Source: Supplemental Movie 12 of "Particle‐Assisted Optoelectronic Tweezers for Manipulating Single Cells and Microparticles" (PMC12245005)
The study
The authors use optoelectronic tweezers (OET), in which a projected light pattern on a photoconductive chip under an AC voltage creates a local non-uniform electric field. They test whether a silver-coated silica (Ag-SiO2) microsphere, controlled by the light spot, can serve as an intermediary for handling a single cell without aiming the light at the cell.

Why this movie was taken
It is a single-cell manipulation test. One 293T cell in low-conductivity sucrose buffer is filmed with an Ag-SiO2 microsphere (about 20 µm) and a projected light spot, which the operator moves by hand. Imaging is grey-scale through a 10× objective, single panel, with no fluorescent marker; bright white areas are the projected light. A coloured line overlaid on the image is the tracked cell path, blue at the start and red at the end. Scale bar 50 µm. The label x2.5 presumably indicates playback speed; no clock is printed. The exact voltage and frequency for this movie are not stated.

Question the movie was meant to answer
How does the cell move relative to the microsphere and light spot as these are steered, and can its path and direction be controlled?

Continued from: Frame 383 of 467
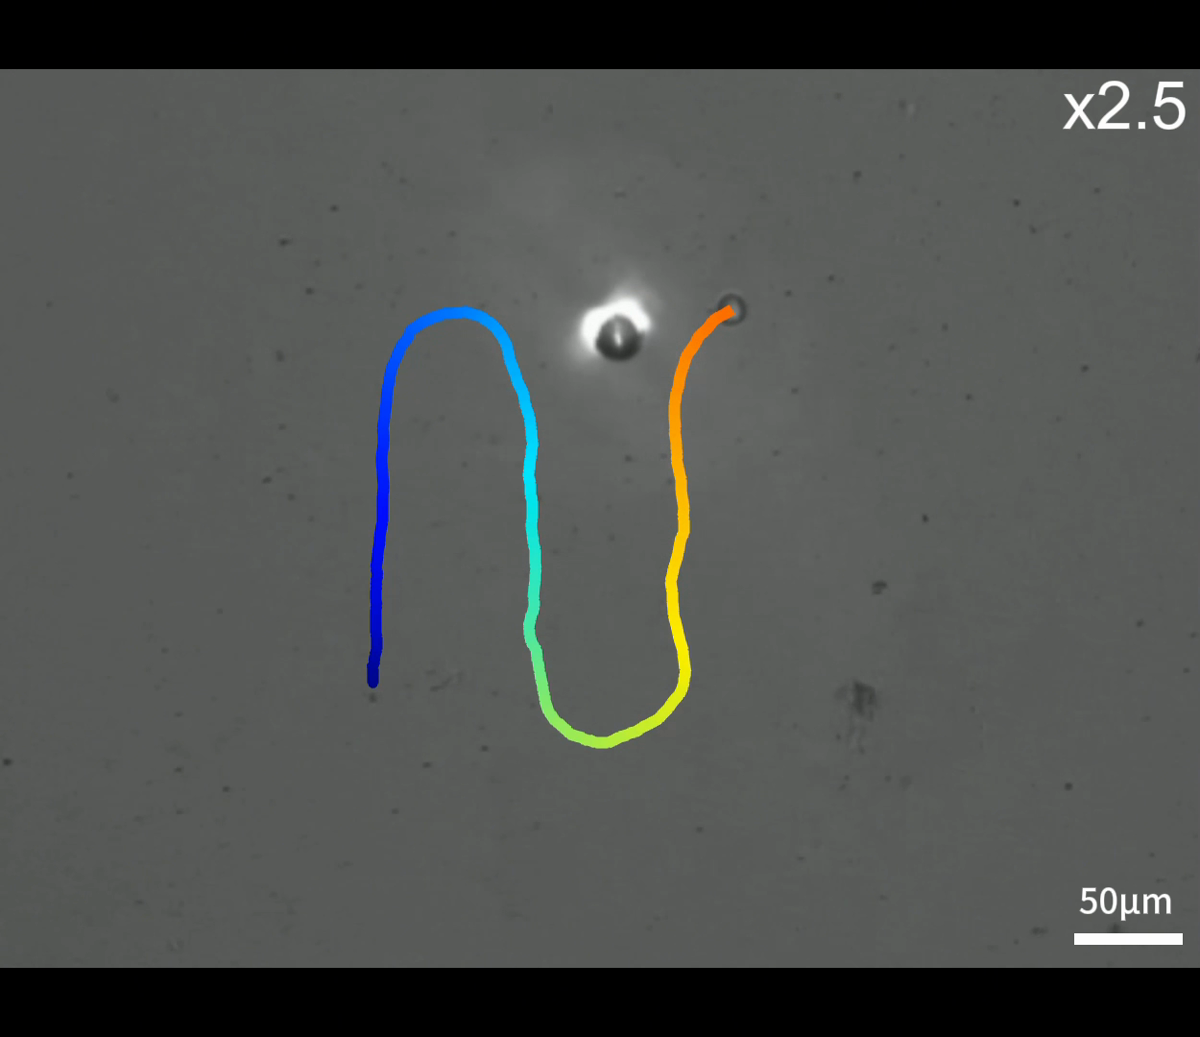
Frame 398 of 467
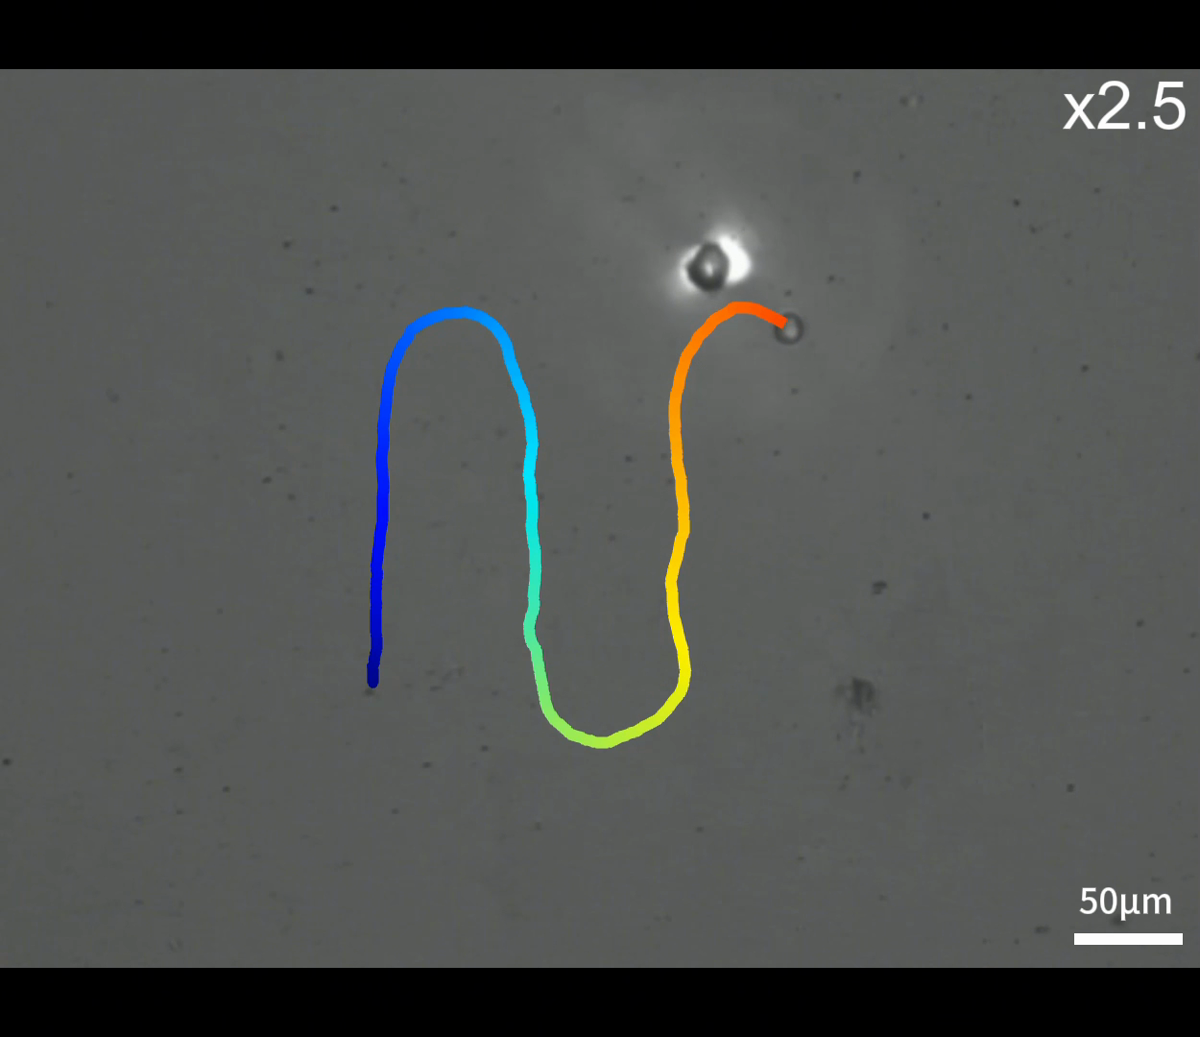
The cell rounds the apex of its third turn and starts heading back down, parallel to the second leg, because the operator has carried the sphere around its outside. The line from sphere to cell rotates by about 55°, and the cell's heading follows it within about 5°, ending about 120° off its former upward run. The sphere's net move is about 54 µm and the cell covers about 30 µm.

The cell is slowest at first, near the apex, where the separation peaks at 57–58 µm, and then picks up. Late in the interval it runs about a third faster than midway, while separation falls from about 54 to 48 µm. This repeats the first U-turn and fits a repulsion that steepens with proximity, probably between the dipoles induced in cell and sphere, although outward field-driven flow could behave similarly.

The light sits on the sphere's leading, outer side. The cell's heading fits the line from the sphere better than that from the light by about 10° in most of the interval, favouring the sphere as the repeller. The cell remains round and untouched.

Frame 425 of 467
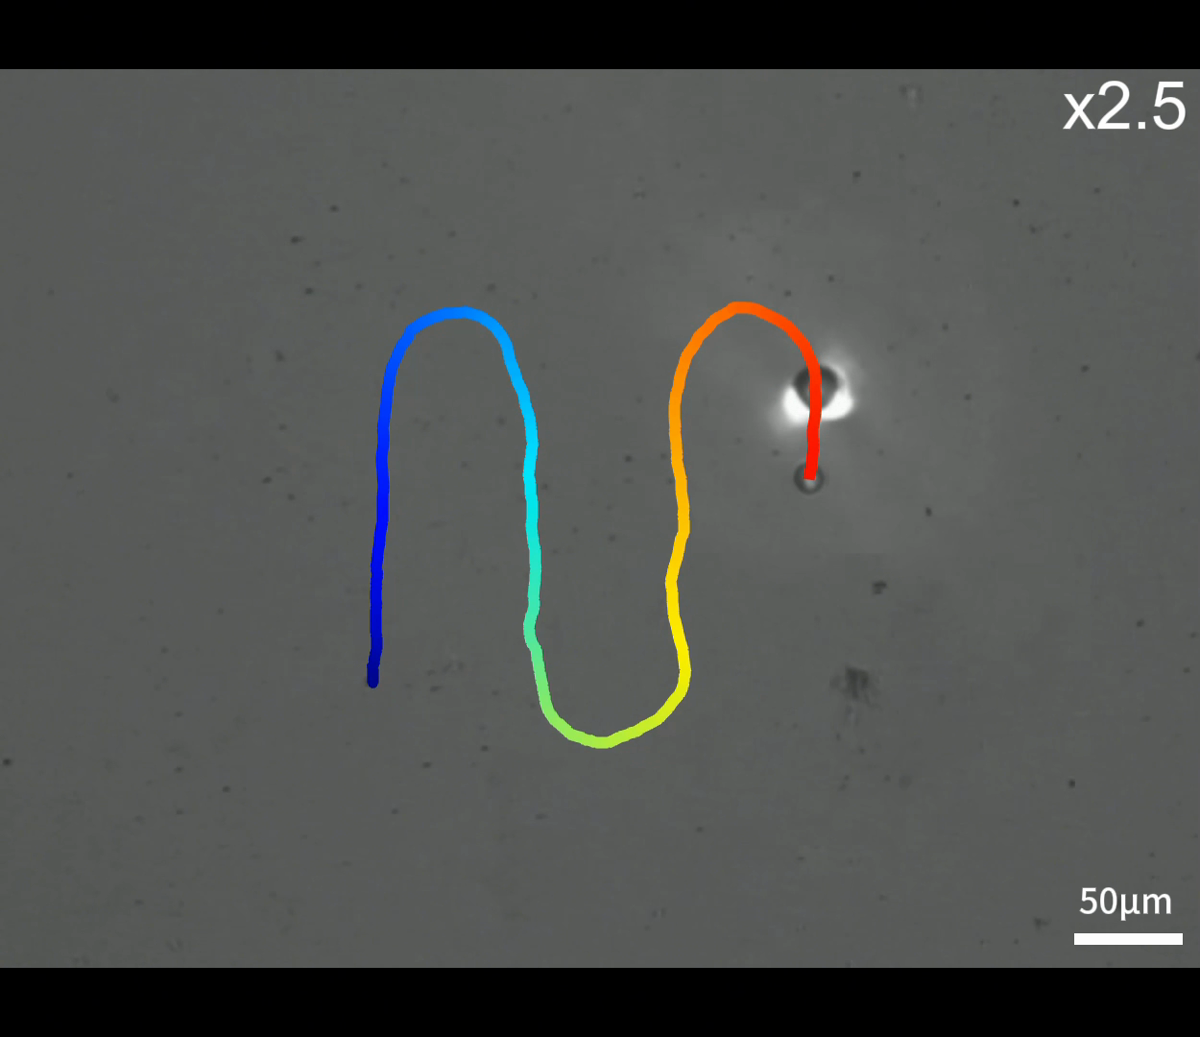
The cell completes its third U-turn and runs back parallel to its second leg, because the operator has brought the microsphere over the turn and directly behind it. The sphere-to-cell line rotates by about 55°, and the cell's heading follows within about 10°. The sphere covers about 90 µm and the cell about 70 µm. During the sphere's fast sideways sweep, the cell keeps its own slower pace and turns away at an angle, again unlike a particle caught in a wake.

As the sphere drops in behind, the gap closes from about 48 to 45 µm, much as it did after the first U-turn, and the cell takes its fastest step of the interval. Cell and sphere then advance together at a steady gap, as expected if repulsion, probably between the dipoles induced in cell and sphere, balances drag; outward field-driven flow remains possible.

The cell's heading runs between the lines drawn from the sphere and from the light, a few degrees from each, so this interval does not separate them. The cell remains round and untouched.

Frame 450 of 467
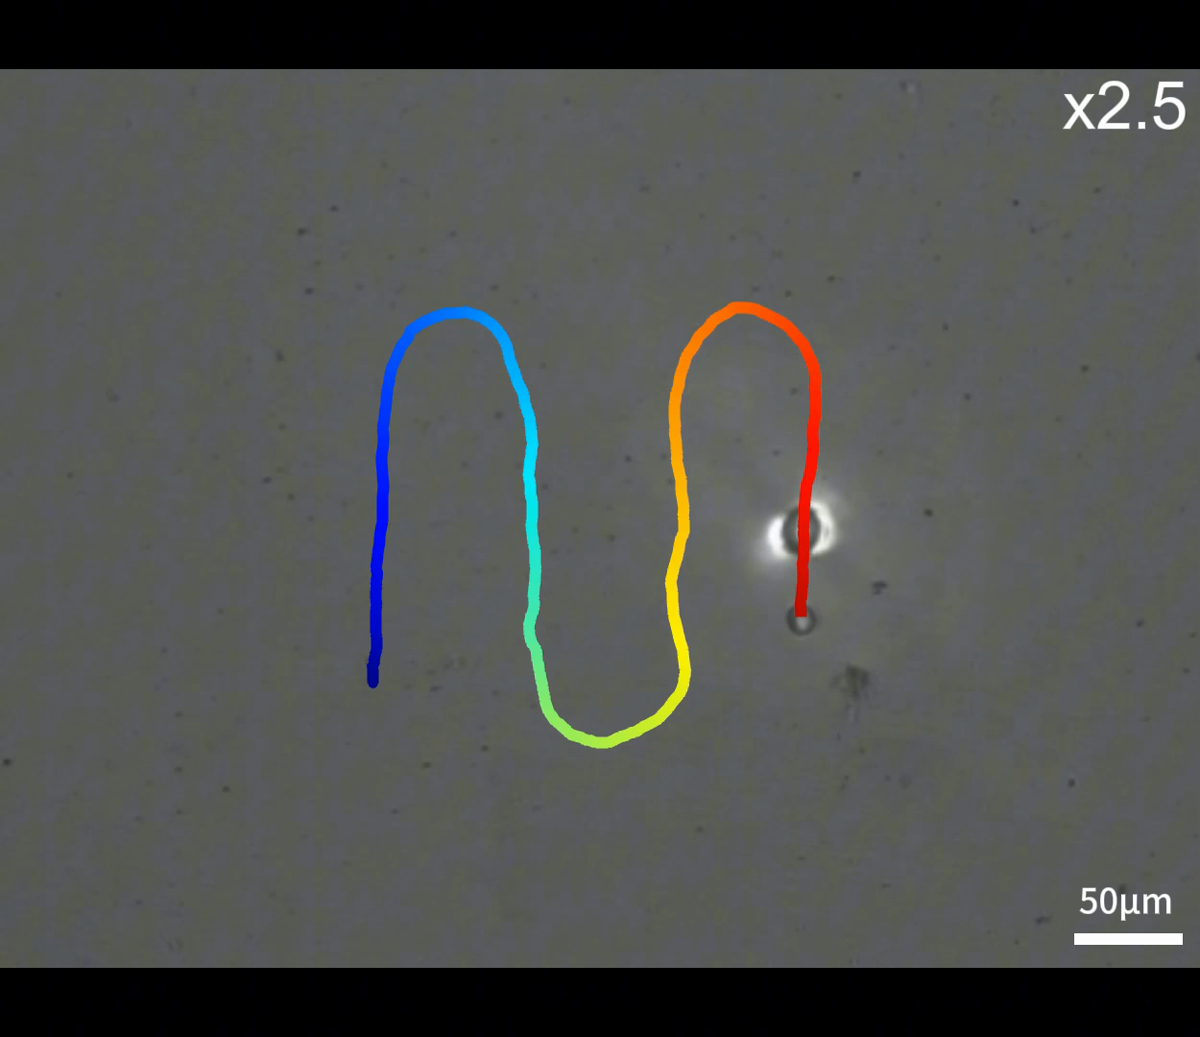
The cell is driven straight down its fourth leg with the microsphere behind it, about 67 µm each at a nearly constant 42–45 µm separation. Its pace rises and falls modestly with the sphere's, while any change in gap is near the measurement limit. A steep repulsion balanced by viscous drag would behave this way, since a small change in gap could adjust the cell's speed. Repulsion between the dipoles induced in cell and sphere remains the likeliest drive, with local outward flow possible.

The cell drifts roughly 2–3 µm inward while the sphere sits to the outer side, then straightens once the sphere moves in line behind it. This small deflection agrees with the larger weaves. The brightest light then stays on the sphere's inner flank, yet the cell keeps within about 4° of the line from the sphere and 10–16° off the line from the light, which favours the sphere as the repeller. The cell remains untouched and round. Its dark rim is as strong as at the start, without visible swelling or blebbing; at this resolution, that does not establish viability.

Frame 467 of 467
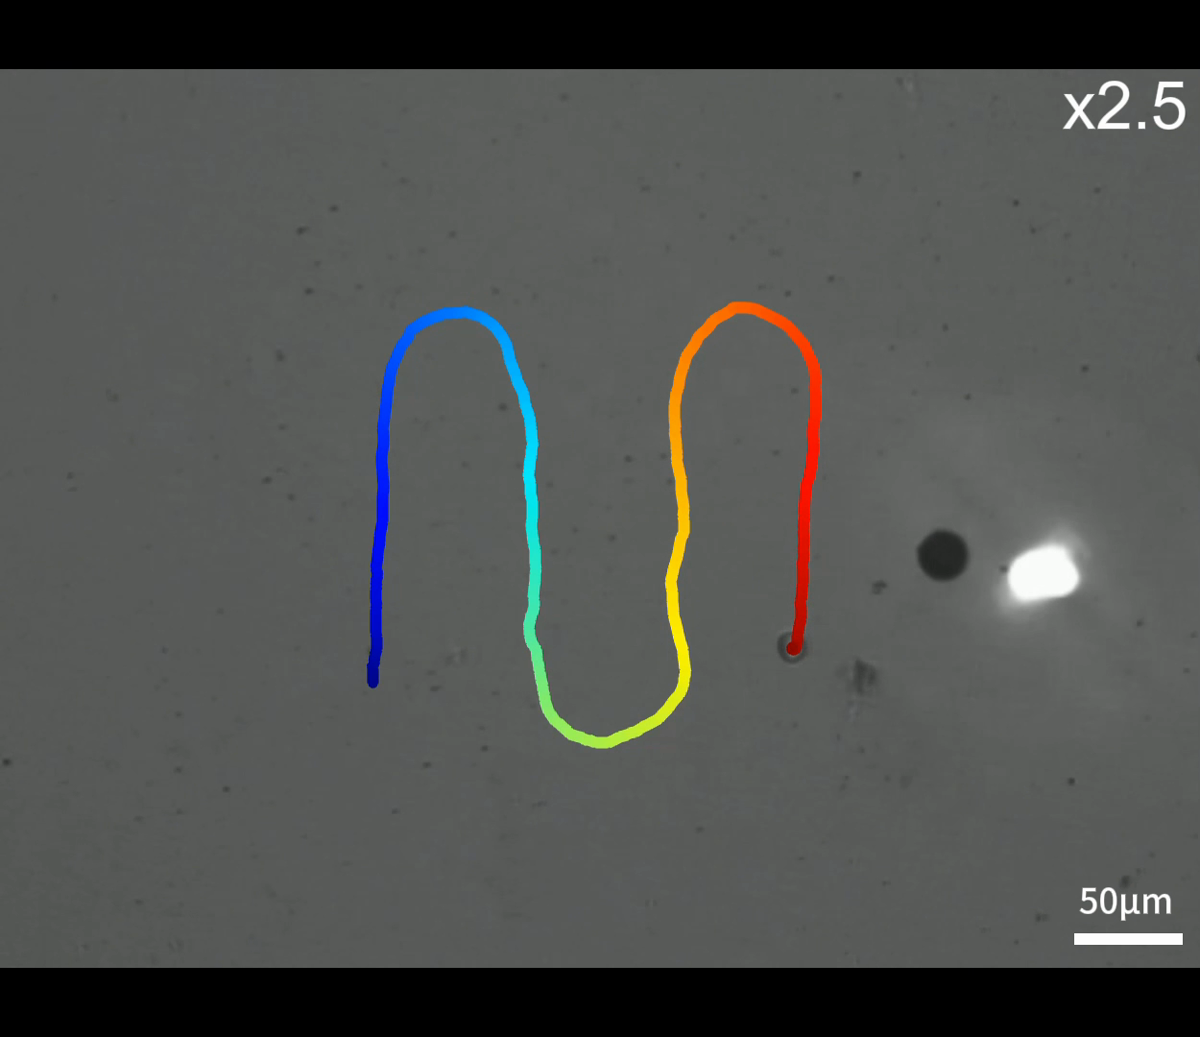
The cell is released. It first slows while the sphere stands still behind it, its pace halving as the gap opens only from about 41 to 44 µm; the operator then draws the sphere outward, away from all the earlier legs. The cell covers about 13 µm in ever shorter steps and has almost stopped as separation passes 51 µm. It stays nearly still as separation reaches about 80 µm. Since inertia is negligible, the push itself has faded. The cell does not follow the sphere, which excludes attraction. It creeps only about 2 µm more, so any background current is weak, and the cell again moves passively.

On the first leg, the cell moved briskly at 53–58 µm. Its near-stop at similar or smaller spacing shows that distance alone does not set the push. The light has moved to the sphere's far side, and in the last two frames it jumps clear, leaving the sphere dark. Because light alone attracts a 293T cell at these settings in the paper's Movie 10, loss of direct repulsion by light is unlikely; a less strongly polarised sphere, with the cell in weaker field, fits better. Changed voltage or weak surface adhesion are alternatives.

The finished track shows three controlled U-turns without contact, probably driven by repulsion between like-polarised cell and sphere, though local outward flow is not excluded. The cell remains round; viability is untested.

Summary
At the title card's 10 Vpp and 250 kHz, the field can cross a suspended 293T cell's membrane and polarise its conductive cytoplasm. Here the round cell moves as a passive body, away from the light-steered microsphere. No clock is shown, so times are frame numbers. The cell starts free (91), runs ahead of the sphere on its first leg (to about 161), and makes a U-turn as the sphere swings around its outside (161–210). It runs back (210–270), makes a mirror-image U-turn (270–317), weaves up a third leg (317–373), turns again (373–425) and is driven down a fourth leg (to 450). It then stops as the sphere halts and withdraws (450–467). Over roughly 0.8 mm the surfaces never touch; centre-to-centre spacing is about 41–71 µm while the cell is driven. Negative dielectrophoresis from the light is unlikely: in the paper's Movie 10, at the same nominal settings, light alone attracts a 293T cell and a lit Ag-SiO2 sphere repels it. Repulsion between cell and sphere polarised in the same sense (PMC6190311), balanced by viscous drag, is the likeliest mechanism, though local outward flow is possible.

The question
The movie answers the control question clearly for this one cell and the mechanism only partly. The cell's direction follows the line away from the sphere: a sphere behind drives it straight, and a sphere beside it turns it. Turns of both handedness (161–210, 270–317, 373–425) and alternating deflections (317–373) show repeatable steering. Where the lines from sphere and light differ, the cell's heading is typically about 3° from the sphere's line and 11° from the light's; the second turn is the exception. Pace often rises as spacing falls, but not consistently. At 450–467 the cell nearly stops, so it is neither attracted nor towed. Its stop at about 51 µm, with light moved to the sphere's far side, suggests that the push depends on how the sphere is lit. Movie 10 supplies a light-only comparison, in another cell; tracer beads and a frequency sweep in this layout would test flow and polarity.

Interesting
First, the working distance alternates with direction: about 53–58 µm on most of the first and third legs, but 42–48 µm on the second and fourth. A steady loss of ions from the cell would not reverse this way. Light sits on the sphere's cell-facing side mainly on the wider-spaced legs, so stronger field there may strengthen the push; a slow current or chip asymmetry could also do it. Moderate confidence in the pattern, low in the cause. Repeat the path rotated by 180°, with the light offset held fixed.

Second, the cell's dark rim keeps its contrast and diameter throughout, whereas in Movie 9 a cell driven directly by light at 50 kHz turns into a broader, paler ghost, labelled as lysis. This suggests that no gross lysis occurred here, but frequency and exposure both differ. Moderate confidence; viability is untested. Use a membrane-impermeant dye, compare both methods at one frequency, then regrow the cell.

Third, the cell glides without visible sticking, while a loose clump drifts about 50 µm overall, roughly along the first leg's direction and some fifteenfold slower than the driven cell. A slow background flow would explain it, but the clump turns slightly toward the sphere and light as they pass at the end, so field attraction is possible. Low confidence. Track neutral tracer beads at several heights with the field on and off.

